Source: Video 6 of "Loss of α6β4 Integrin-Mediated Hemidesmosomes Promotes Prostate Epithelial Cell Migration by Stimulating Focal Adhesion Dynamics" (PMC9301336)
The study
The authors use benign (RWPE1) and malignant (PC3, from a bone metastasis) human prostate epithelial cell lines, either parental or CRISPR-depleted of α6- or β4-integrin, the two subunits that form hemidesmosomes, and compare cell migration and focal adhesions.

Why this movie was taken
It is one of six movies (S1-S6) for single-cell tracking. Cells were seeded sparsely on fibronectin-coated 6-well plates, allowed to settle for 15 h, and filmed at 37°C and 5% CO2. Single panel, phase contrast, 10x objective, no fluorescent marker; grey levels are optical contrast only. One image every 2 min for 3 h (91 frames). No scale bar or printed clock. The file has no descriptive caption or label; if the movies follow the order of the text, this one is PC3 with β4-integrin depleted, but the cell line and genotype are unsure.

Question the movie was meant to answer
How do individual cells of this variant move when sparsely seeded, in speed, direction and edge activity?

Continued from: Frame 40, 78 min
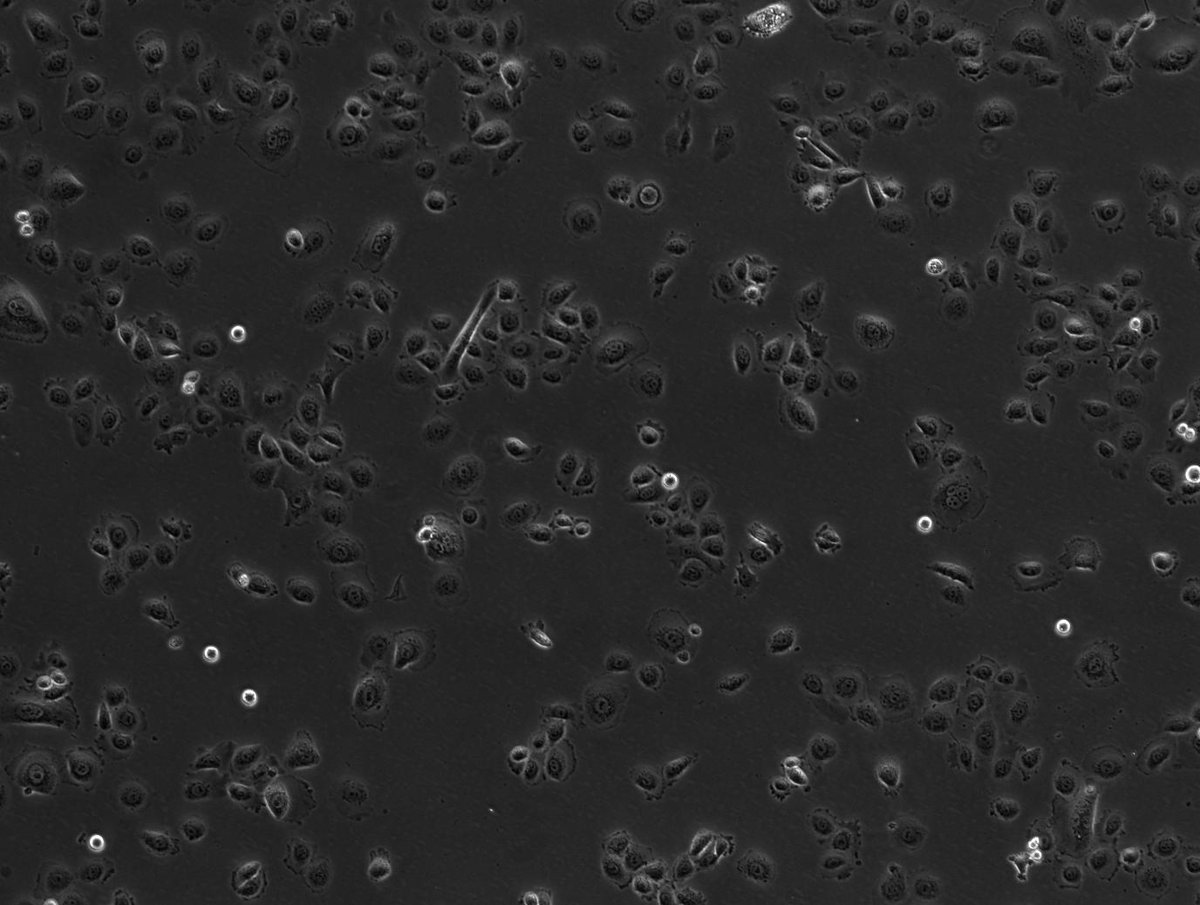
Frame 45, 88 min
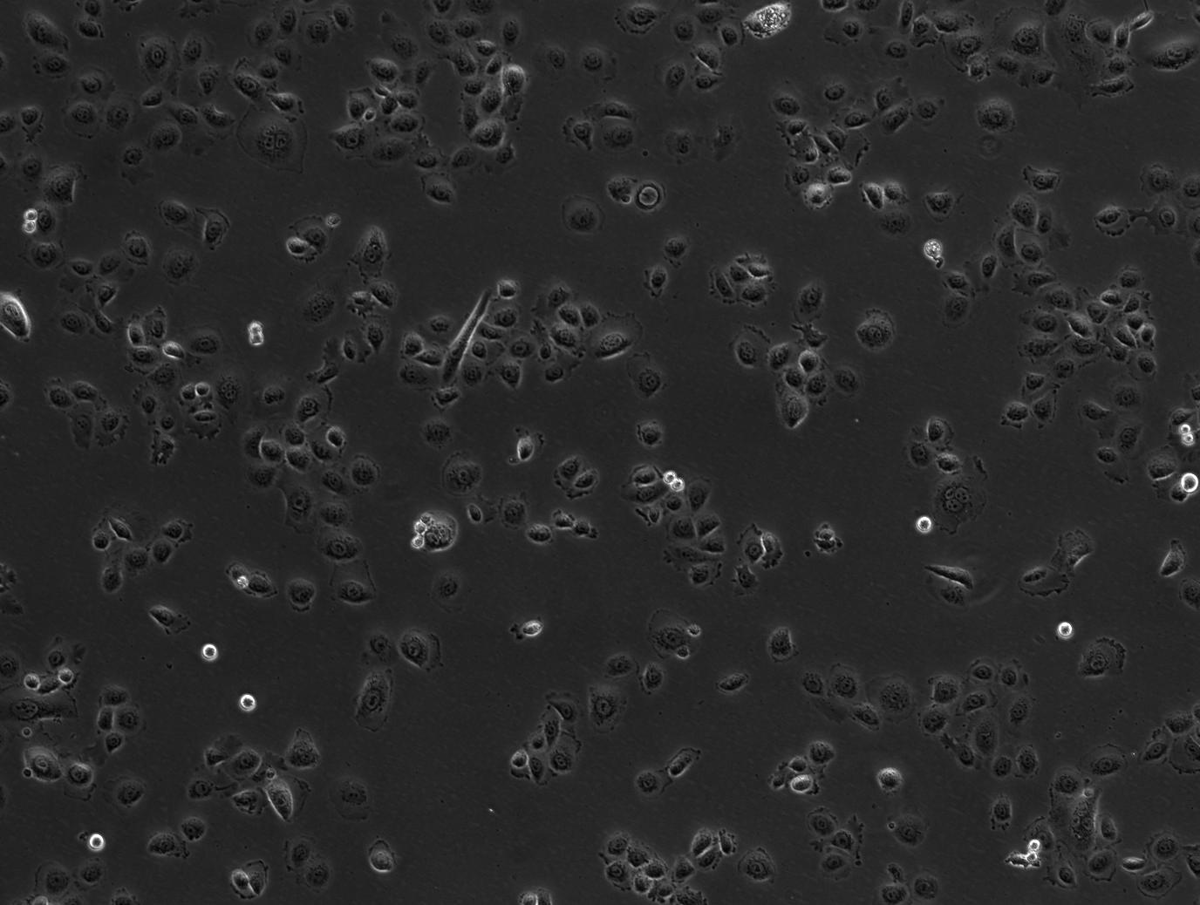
The rounded population continues to prove mitotic. An isolated sphere near the left-hand group elongates by 86 min and is waisted into two bodies by 88. The sphere just right of centre, which rounded by 38 min, elongates around 84 and is paired by 86-88, so it spent about 45 min round before cleaving, a plausible mitotic duration. Several other spheres remain undivided, so their fate is open.

Daughters regain grip at very different times. The second above-centre daughter only now flattens, at about 78-82 min, more than 60 min after cleavage and some 40 min after its sister. The lower-left-margin daughters have moved apart but remain rounded, while the lumpy pair in the left-hand group is dimming and flattening, which favours daughters over apoptosis.

The left-margin giant contracts further into a compact, bright ellipse. By contrast, the taut spindles up and right of centre shorten and dissolve into ragged cells by 88 min, so their stretch was transient, probably ending through adhesion release or relaxation.

A pale sphere crosses the left side in a steady upward drift past stationary neighbours, reinforcing medium flow. Most spread cells keep their places.

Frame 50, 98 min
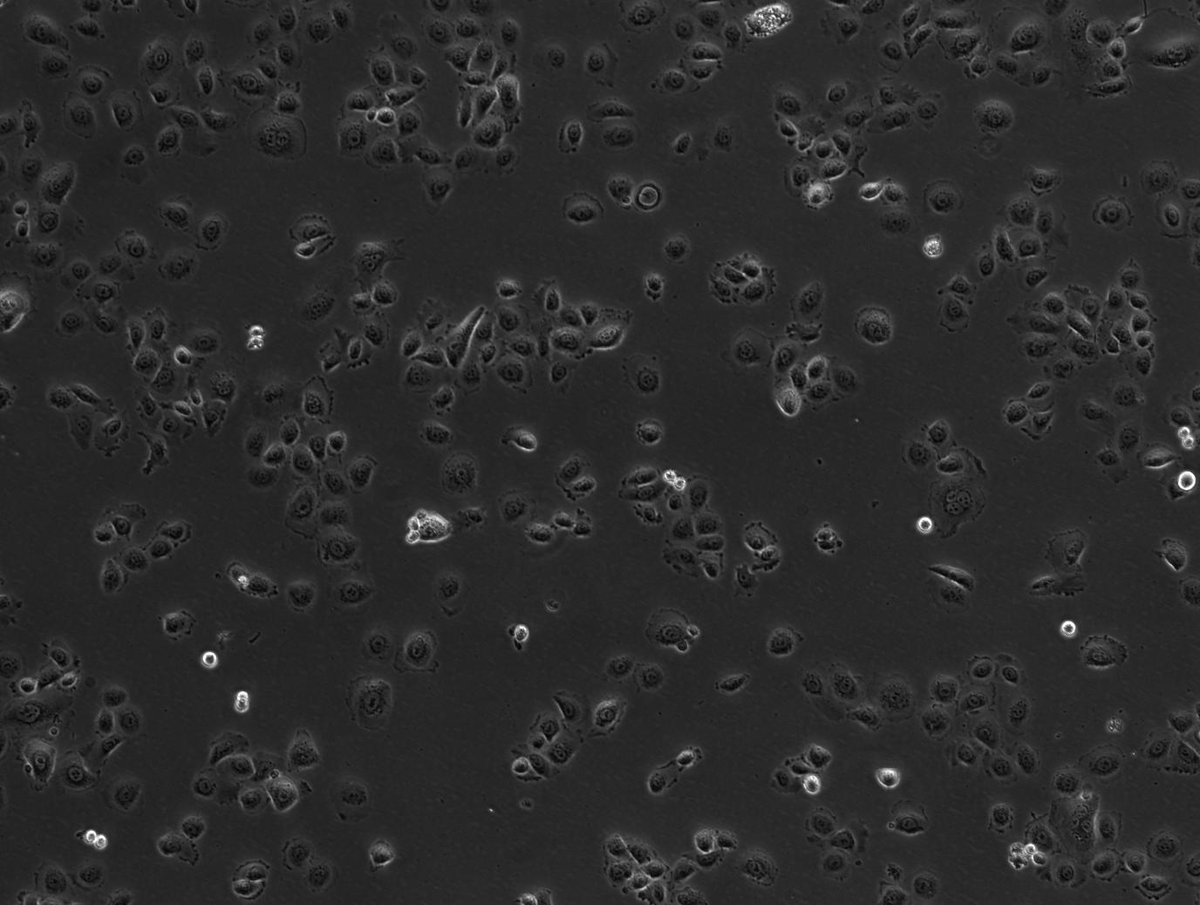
Two more isolated spheres on the lower left enter cytokinesis, confirming them as mitotic. The one near the bottom is still a single body at 92 min and paired by 94-96, while the one below the left-hand group elongates around 94 and looks waisted by 98. Both had been round for a little over 40 min. Several other bright spheres remain undivided. The pair that split at 88 min stays round, with one daughter turning lumpy. This is probably cortical blebbing, which is common after cytokinesis in other cells, although early death cannot be excluded.

Older daughters are regaining adhesion: the left-margin pair, born near 72 min, dims and moves apart from about 92-94, one of the lower-right pair born near 74 min flattens by about 94-96 while its sister stays round, and the lower-left-margin daughters have largely lost their brightness.

Tension also keeps cycling. The left-margin giant relaxes from its bright ellipse into a broader, dimmer form, and the long central spindle shortens and widens, whereas the big granular cell near the centre, with small spheres attached, tightens into a bright wedge. Changing actomyosin pull and adhesion release probably explain these reversals. Most spread cells ruffle without clear net travel.

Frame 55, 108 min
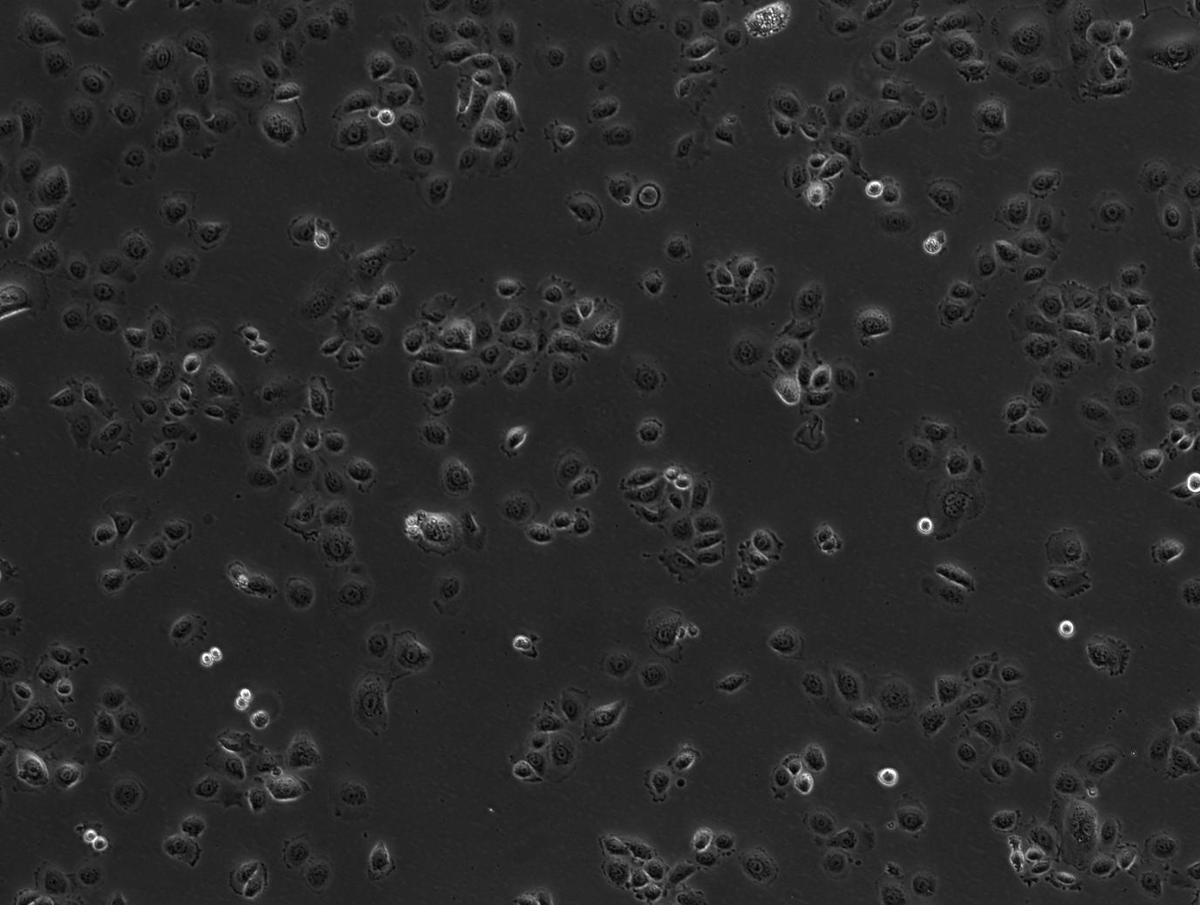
Division and re-adhesion continue side by side. The isolated sphere on the lower left that was still single at 98 min elongates by 100, waists at 102 and is two bodies by 104, matching the earlier pace. Its neighbour, already waisted at 98, completes separation. The pair that split at 88 min dims and flattens by 108, weakening early death as the explanation for its lumpy daughter and favouring transient blebbing during respreading. The right-margin daughters are also losing their roundness about 30 min after cleavage.

New cells are rounding: a bright oval up and right of centre becomes a sphere by about 106, as does a partly rounded isolated cell in the lower right, and a cell in the upper-left group rounds by about 104. All three could be entering mitosis.

Tension again reverses: the granular central cell relaxes and reveals its nuclear region, the long central spindle becomes a compact polygon, and the left-margin giant re-forms a taut edge.

A sphere rises rapidly from the lower left and passes close to the new daughters. It lacks visible protrusions, so it is probably a floating cell, not a migrating one or a third daughter.

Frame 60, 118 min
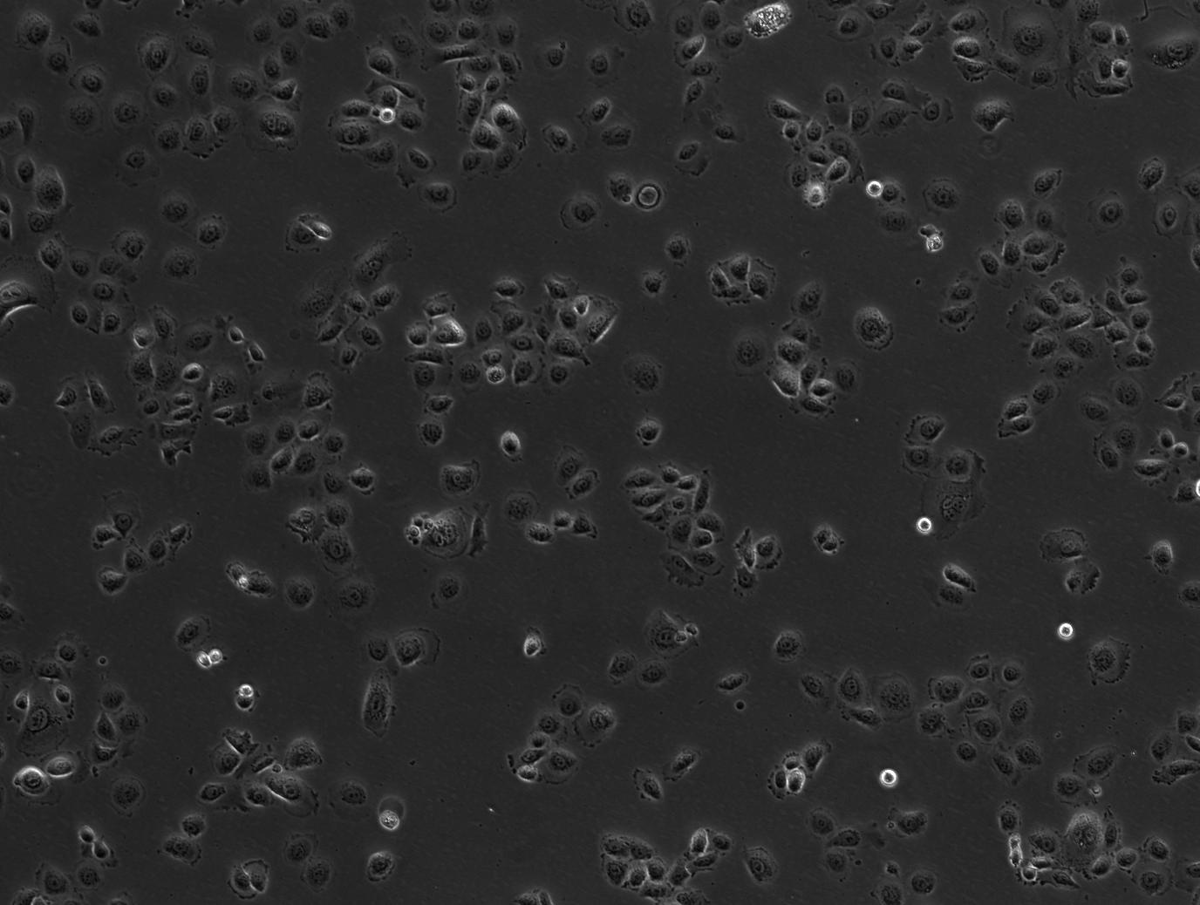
The daughters are rebuilding adhesion at different rates, and I see no clear new cleavage. The pair near the bottom on the left, born about 94-96 min, dims and moves apart by 118. The doublet in the compact group right of centre, probably the pair born near 86-88, has flattened in among its neighbours. The two younger pairs on the lower left stay mostly round, although one daughter of the lower pair dims at 118, perhaps the start of spreading. The cell up and right of centre that rounded by about 106 stays a smooth, single sphere, as do the isolated cell in the lower right and the one in the upper-left group, so mitosis is likely in all three but not yet shown. Several other bright spheres remain undivided.

Contraction continues elsewhere: an isolated spindle left of centre pulls into an oval, while the granular central cell broadens.

The sphere that passed the lower-left daughters travels on up and right in nearly equal steps past stationary cells, and a second follows from below, so flow probably carries both.

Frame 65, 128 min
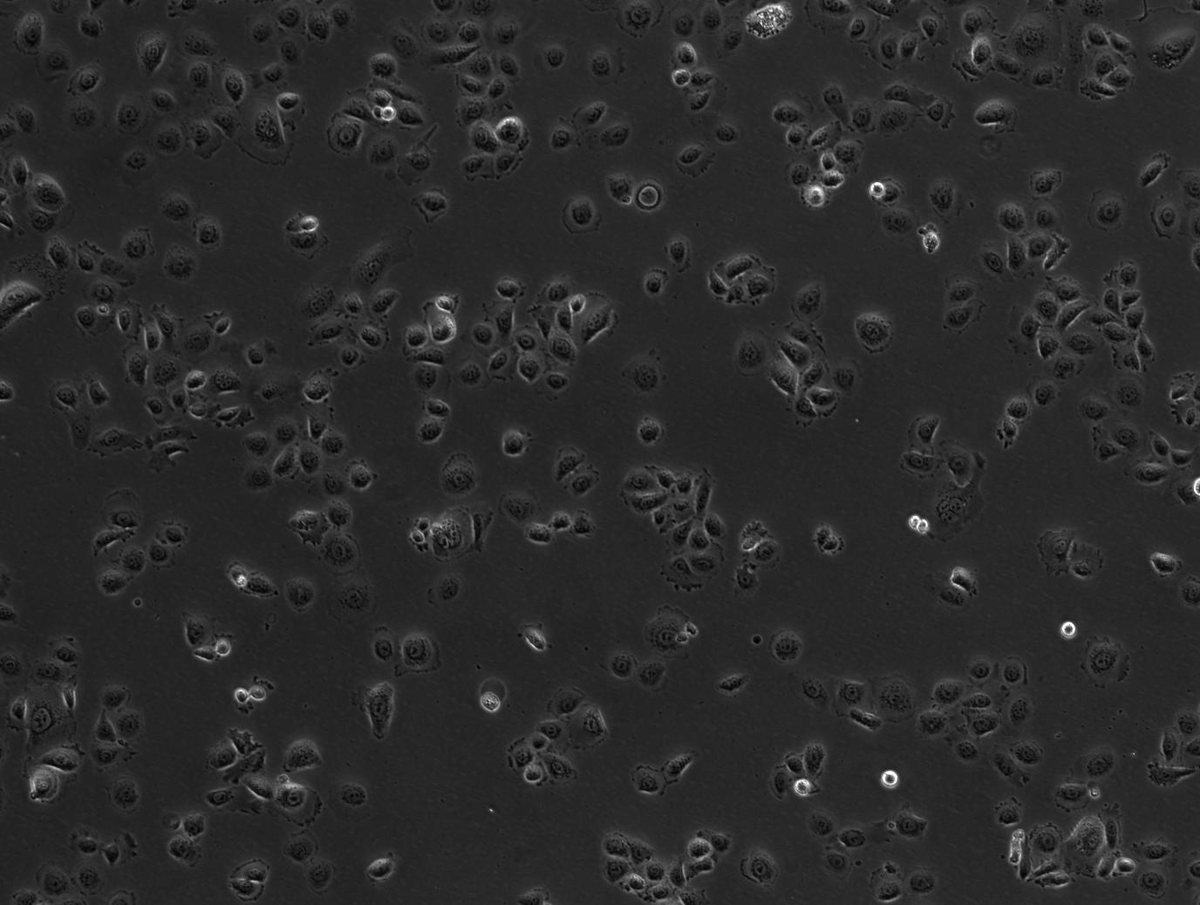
One long-rounded cell finally divides: the sphere beside the very large cell right of centre is still single at 122 min, elongated by 124 and clearly two bodies by 128. This cell rounded by about 58 min, so it waited about 65 min, which would suggest slow mitotic progression, perhaps a delayed spindle checkpoint. Two isolated spheres farther right and lower remain undivided; the upper of them has already been round for about 80 min.

Sisters again regain adhesion unequally. In the upper of the two young lower-left pairs, one daughter flattens by about 124 min while its sister stays bright and round. The lower pair swings around, and protrusions extend beside one daughter, probably actin-driven respreading that gains grip unevenly.

The drifting spheres continue up and right. One ends against a cell near the top, creating a doublet that is not a division. The slower one carries a pale, balloon-like rim, perhaps a large bleb on a dying cell. Most spread cells still ruffle and contract with little net travel.

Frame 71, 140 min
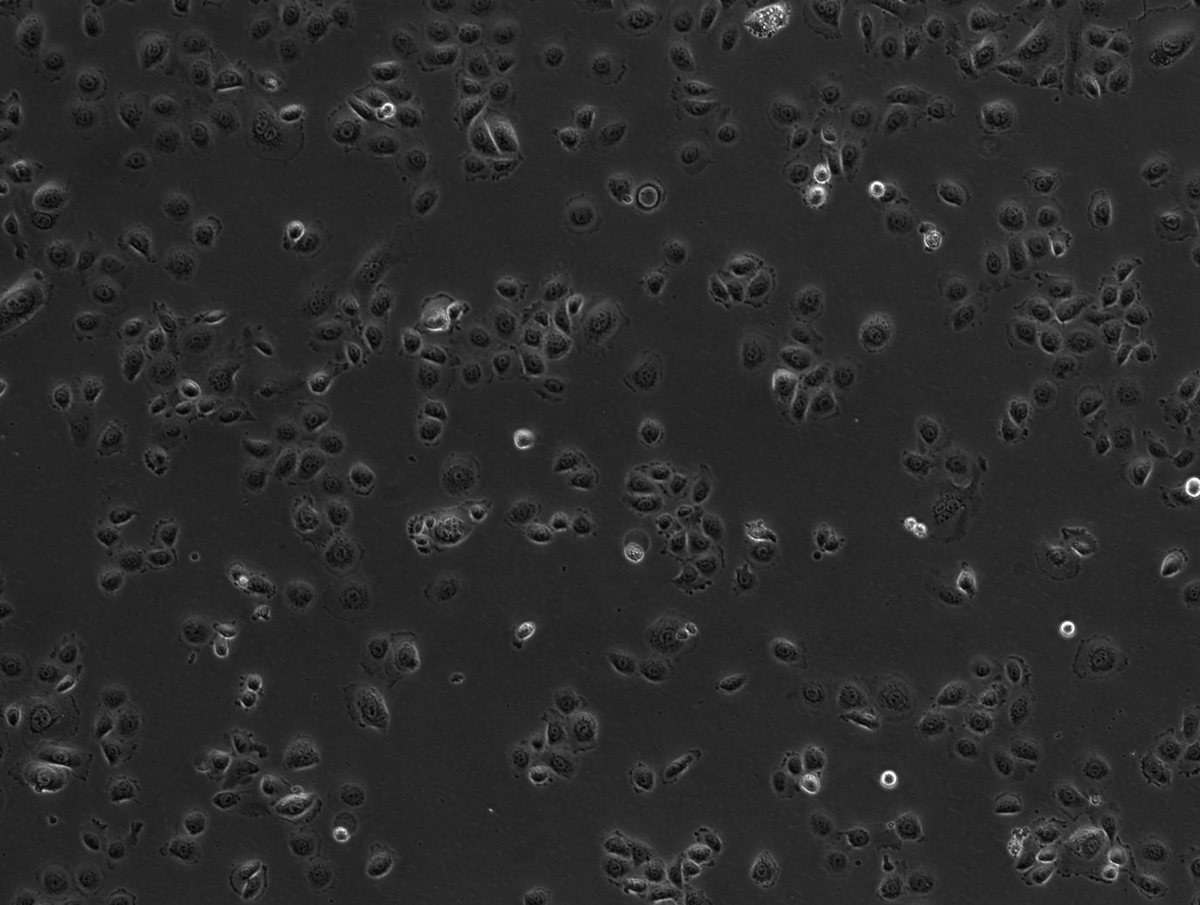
The daughters and tense cells keep rebuilding their footing, and I see no clear new cleavage. The lower of the two young lower-left pairs swings round, then dims and turns ragged by 140 min, roughly 42-44 min after cleavage and close to earlier respreading times; its sisters still touch, possibly through a midbody. An isolated cell near the centre rounds gradually, becoming a bright sphere by 140, and one in the group up and right of centre does the same by about 138-140. Mitotic entry is likely in both, though earlier reversals mean it could be contraction.

Tension shifts again. The thin, taut cell beside the granular central cell recoils into a compact body by about 134-136, probably as adhesions release. The left-margin giant relaxes and shows its interior, while a large lower-left cell retracts its point and broadens sideways with modest displacement.

The balloon-rimmed sphere drifts past an attached cell without sticking, and a similar one enters from below, supporting flow and suggesting weak or lost adhesion in both. Two isolated spheres on the right remain undivided.

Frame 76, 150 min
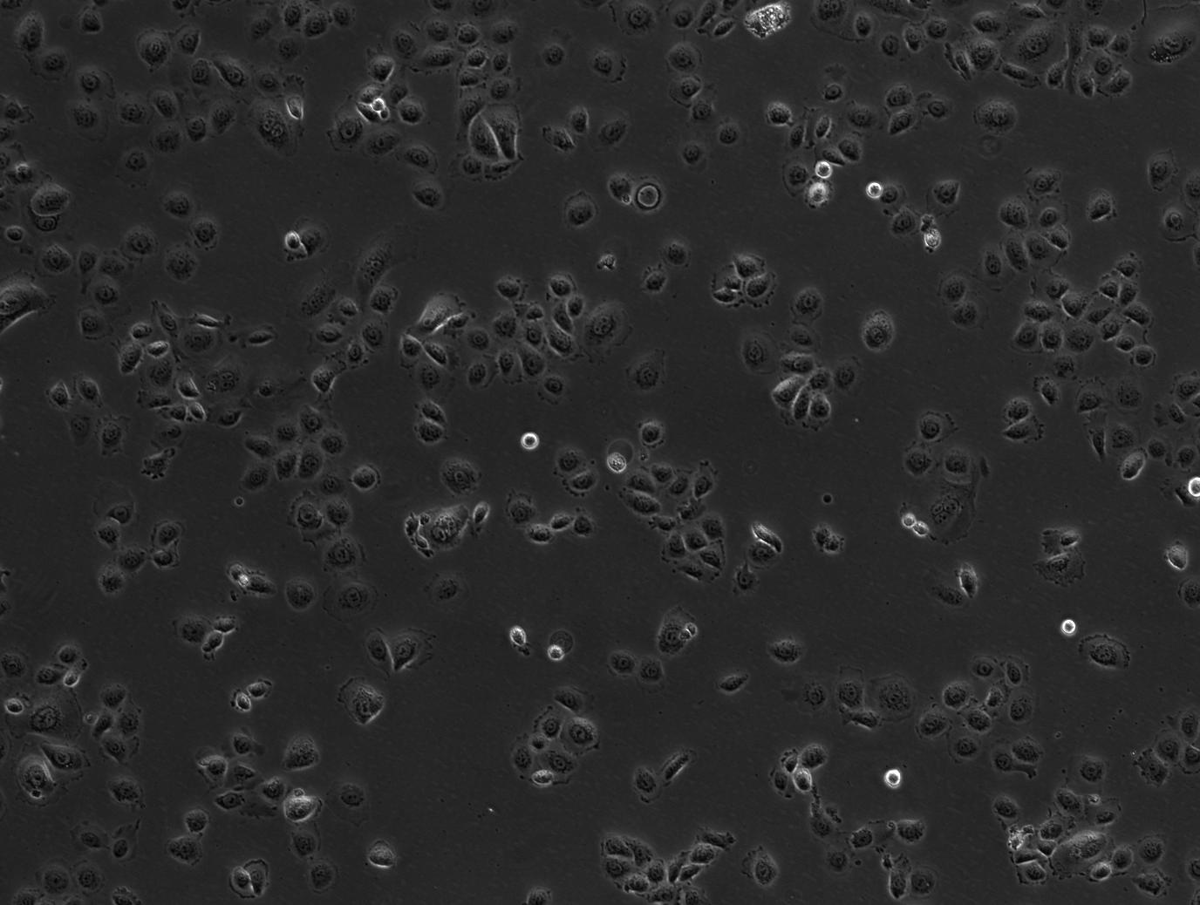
The isolated cell near the centre completes its rounding into a smooth, single sphere and stays uncleaved at 150 min, as does the newly rounded cell up and right of centre. Mitosis is now more likely than transient contraction, though only cleavage would prove it. I see no clear new division. The beside-the-giant daughters, born by 128 min, still touch, but one begins to dim and spread at 148-150, about 24 min after cleavage, while its sister stays bright. The two isolated spheres on the right are still single.

Attached cells rearrange tension locally. A large cell left of centre spreads its upper side into a fan while its lower end narrows to a point beside its neighbour, probably actin protrusion opposed by contraction at one anchored end. The small cell at the granular cell's tip becomes a separate-looking oval, and the left-margin giant regains a taut edge. Their positions barely change.

One balloon-rimmed sphere drifts in nearly equal steps and ends beside an isolated bright cell, forming a false doublet. The other is slowed beside the central group, then slips around it, as expected of a weakly adherent body in flow.

